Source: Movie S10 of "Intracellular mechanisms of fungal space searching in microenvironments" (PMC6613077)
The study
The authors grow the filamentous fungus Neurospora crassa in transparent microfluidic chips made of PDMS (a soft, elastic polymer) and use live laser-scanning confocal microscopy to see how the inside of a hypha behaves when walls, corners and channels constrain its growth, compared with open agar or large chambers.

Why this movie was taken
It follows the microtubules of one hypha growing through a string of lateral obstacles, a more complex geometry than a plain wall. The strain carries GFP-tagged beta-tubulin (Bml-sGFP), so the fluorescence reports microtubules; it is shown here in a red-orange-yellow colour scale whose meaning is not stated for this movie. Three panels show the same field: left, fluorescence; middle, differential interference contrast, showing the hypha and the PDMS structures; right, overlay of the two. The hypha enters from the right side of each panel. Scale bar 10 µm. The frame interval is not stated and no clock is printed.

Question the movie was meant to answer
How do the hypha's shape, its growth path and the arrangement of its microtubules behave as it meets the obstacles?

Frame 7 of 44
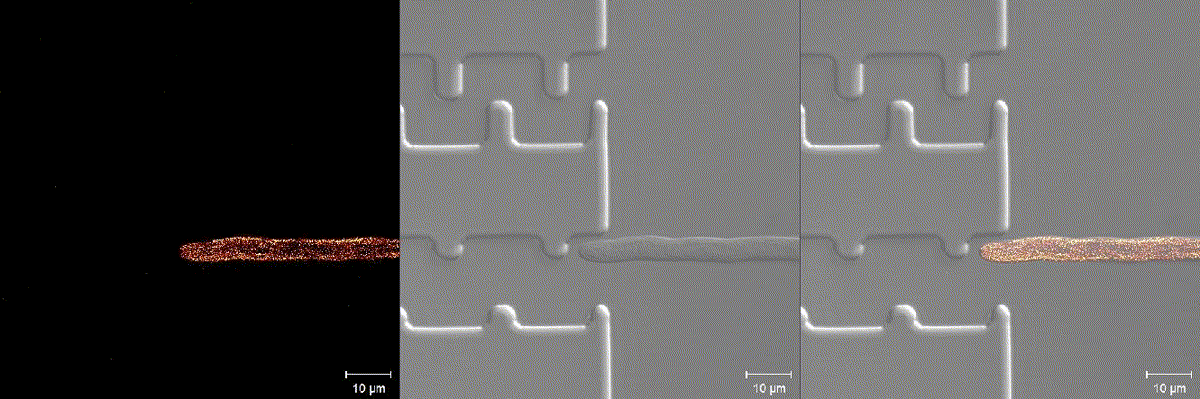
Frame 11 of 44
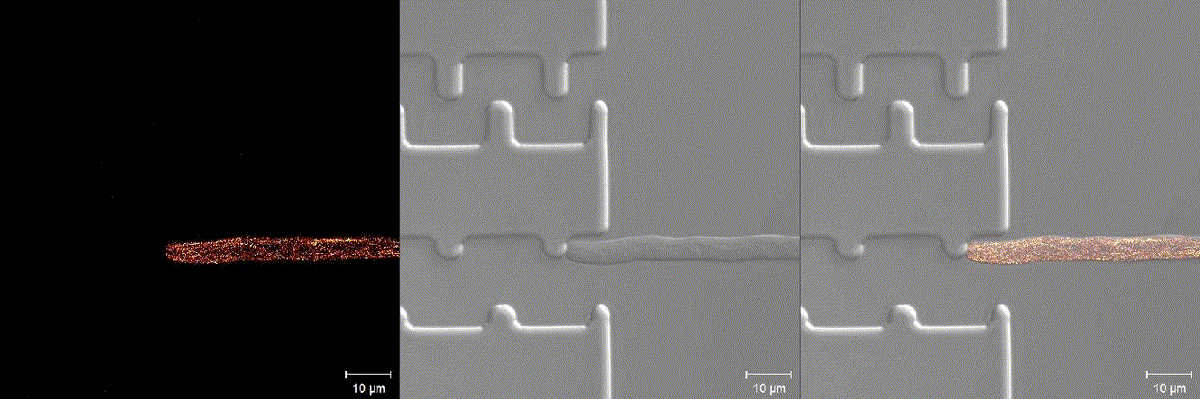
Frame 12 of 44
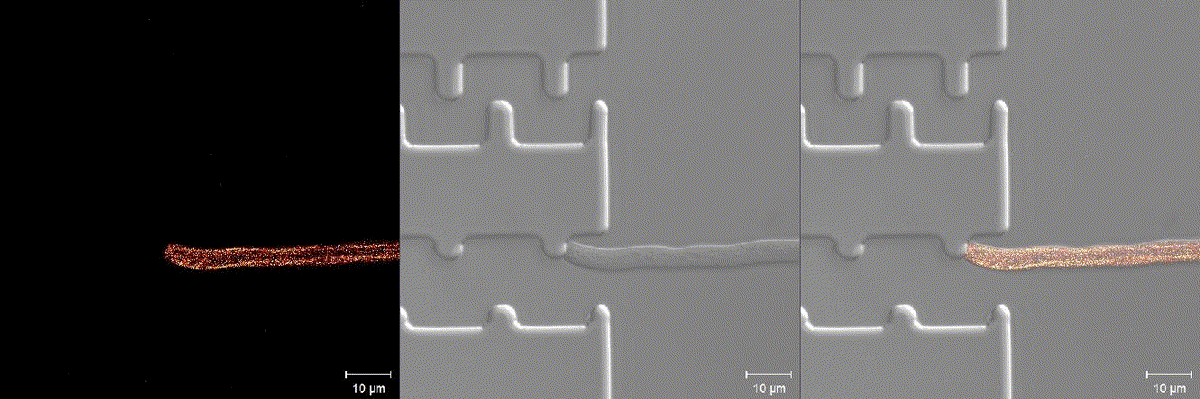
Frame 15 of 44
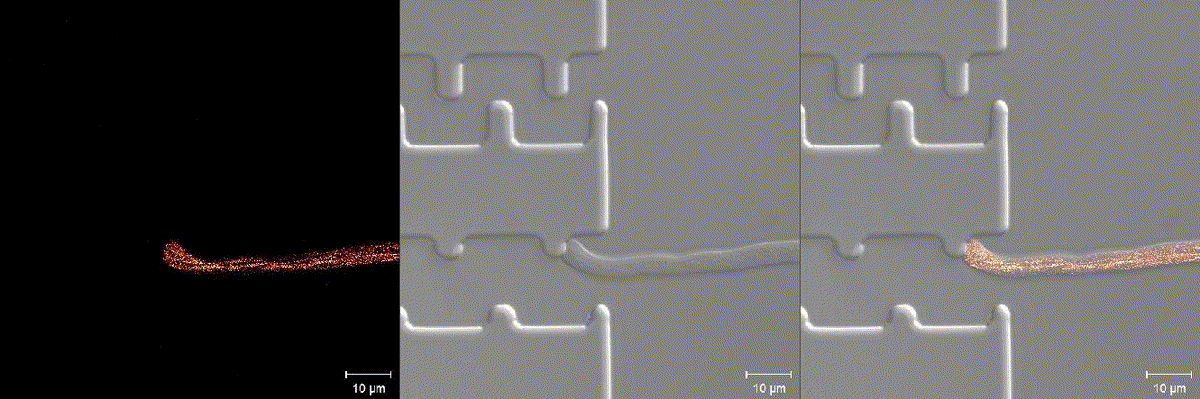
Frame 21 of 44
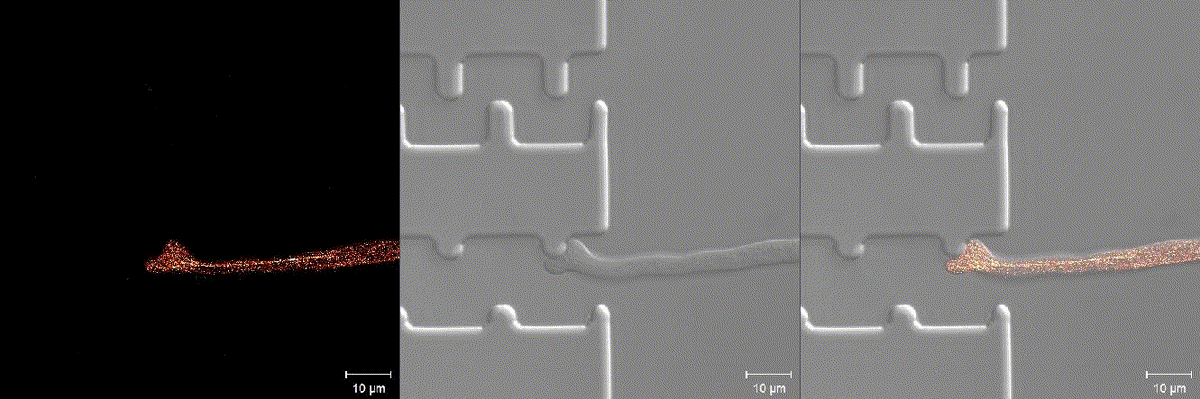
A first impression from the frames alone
The pinned hypha bows sideways abruptly, as in a threshold buckling event. Seen: the tip slows at the knob over frames 9-11. The stiff shank then moves about 3.5 µm sideways in two frames (12 and 13) and largely stops, while the channel walls stay still. Known: older hyphal wall does not grow sideways, so this is passive bending. Inference: continued turgor-driven extension against a blocked tip stores compression until the tube buckles or slips. A bow this shallow needs only a small excess length, roughly a micrometre or less, which is no more than the forward growth lost over frames 9-12. Growth may therefore have continued, hidden, while the tip looked stalled. If so, the apparent arrest is partly mechanical storage, and the bow could serve as a readout of tip force.

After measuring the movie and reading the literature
Blocked fungal thread bows backward while tip stalls
In one filmed fungal thread whose tip jammed against a tiny post, the tube behind it bent sideways and out of focus and shifted slightly backward, which suggests that some growth continued while the tip looked stalled.

The hypha reaches the first knob at about frame 9 and its tip, which had advanced 1.1 µm per frame, almost stops. Three frames later the shank swings sideways. Traced in the transmitted-light panel, it lies within 0.4 px of its line in frames 8-10, shows a 1 px precursor in frame 11, and is displaced 2.2 µm in frame 12, 3.7 µm in frame 13 and about 4.2 µm at plateau. The walls do not move with it. The observation stands.

Two features were missing from the first reading. The bow is three-dimensional: the fluorescent section of the shank narrows by about half while the tip region keeps its signal. And old wall moves backward: edge undulations travel away from the knob by about 1 px in frame 11, 3.4 px in frame 13 and 5 px by frames 20-22, where a synthetic bow with no axial shift gives at most 0.25 px. The farther window is noisy and falls to about 1 px in frames 15-16, so the direction is firmer than the size.

Adding tip advance, backward motion and extra arc gives about 11 px of new length over frames 9-13, against 19.6 px at the free rate. About two fifths of the apparent shortfall would then be hidden, not lost. This rests on one hypha. That the thrust comes from tip growth is inferred: nobody measured force, and part of the bow lies outside the field.

The threshold event is not established. There is a precursor and an intermediate frame, sampling is coarse, and a shallow beam gains amplitude steeply for little extra length. Pivoting in the notch or release from the floor could set the speed. In Movie S8 a second hypha, still before contact, bends about 2.2 µm after striking a wall, but over 4-5 frames. So bending on blockage was measured in 2 of 2 hyphae, and a two-frame jump in 1 of 2. S11 looks slow and similar by eye; S9 and S15 cannot test it; free growth in S3 shows none. The force readout is unsupported.

The source paper's passages on this movie concern microtubules and collision; I found no mention of bowing, though Fig. S24 shows the bent hypha and Fig. S20 a kinked one. Elsewhere, buckling and subapical bending of blocked Candida filaments are published, mycorrhizal hyphae push themselves off walls, and root hairs have been buckled to measure force. This is an ordinary mechanical response in another species, with one modest hint: tip position alone may understate growth during a collision.

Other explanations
1. Movement imposed from outside the field (neighbour, mycelium shift, flow): about 15%. For: the bow continues past the right edge, slope there changes, and a backward tug could also move landmarks right. Against: displacement is largest near the tip; timing follows blockage; a tug should straighten rather than bow; S8 is similar. A wider view would decide; none exists.
2. Pivot or slip of the apex in the notch between knob and wall, turning thrust into sideways swing: about 50% as a contributor to direction and speed. For: the neck swings while the apex stays at the knob. It still needs thrust.
3. Sudden release from floor or roof adhesion: about 30% as a contributor. For: out-of-plane shift. Adhesion itself not visible.
4. Growth reorientation: under 3%; over 40 µm of mature shank moves together.
5. Stage, focus or display artefact: under 2%; walls fixed, defocus local to the shank.

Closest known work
PMC7488538 (opened, passages), nearest: Candida albicans in PDMS; blocked filaments bend or buckle subapically, including at each attempt to penetrate a surface, and the mother cell is pushed back against the chamber wall on penetration. Same: blocked tip, subapical buckling, backward push. What is left as new: the species and a wall-landmark growth budget during the stall, in one hypha.
PMC10964749 (opened, passages): arbuscular mycorrhizal hyphae that hit a wall keep growing, bend and gradually push themselves away. Same: growth continuing behind a blocked tip. Differs: species; no landmark budget in the passages read.
PMC12886323 (opened, passages): Arabidopsis root hairs grown against an elastic obstacle to buckling, with critical force used for wall modulus. This is already the method proposed by the first reader, in a plant cell.
PMC7481688 (opened, keyword search): hyphae in channels including comparison with Neurospora; no such event found.
PMC4371639 and PMC11563782: abstracts only. PMC9552746 could not be opened.

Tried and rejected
Landmarks near the tip (x=215-290, Gaussian detrend): biased 2-3 px in the synthetic test. Lower edge: larger, unstable, hits the 10 px limit. Far window (x=300-380): noisy, reported but not used for the budget. Frames 1-7 traces near the tip follow the channel wall. Knob deflection: about 1 px, near noise and confounded by contact shading. Frame-difference size: dominated by noise. S8 centroid dips at frames 15-17 before contact accompany a focus change; outer edges stay within a few px. Backward landmarks in S8 and edge tracking in S11 were not done and cannot now be run.

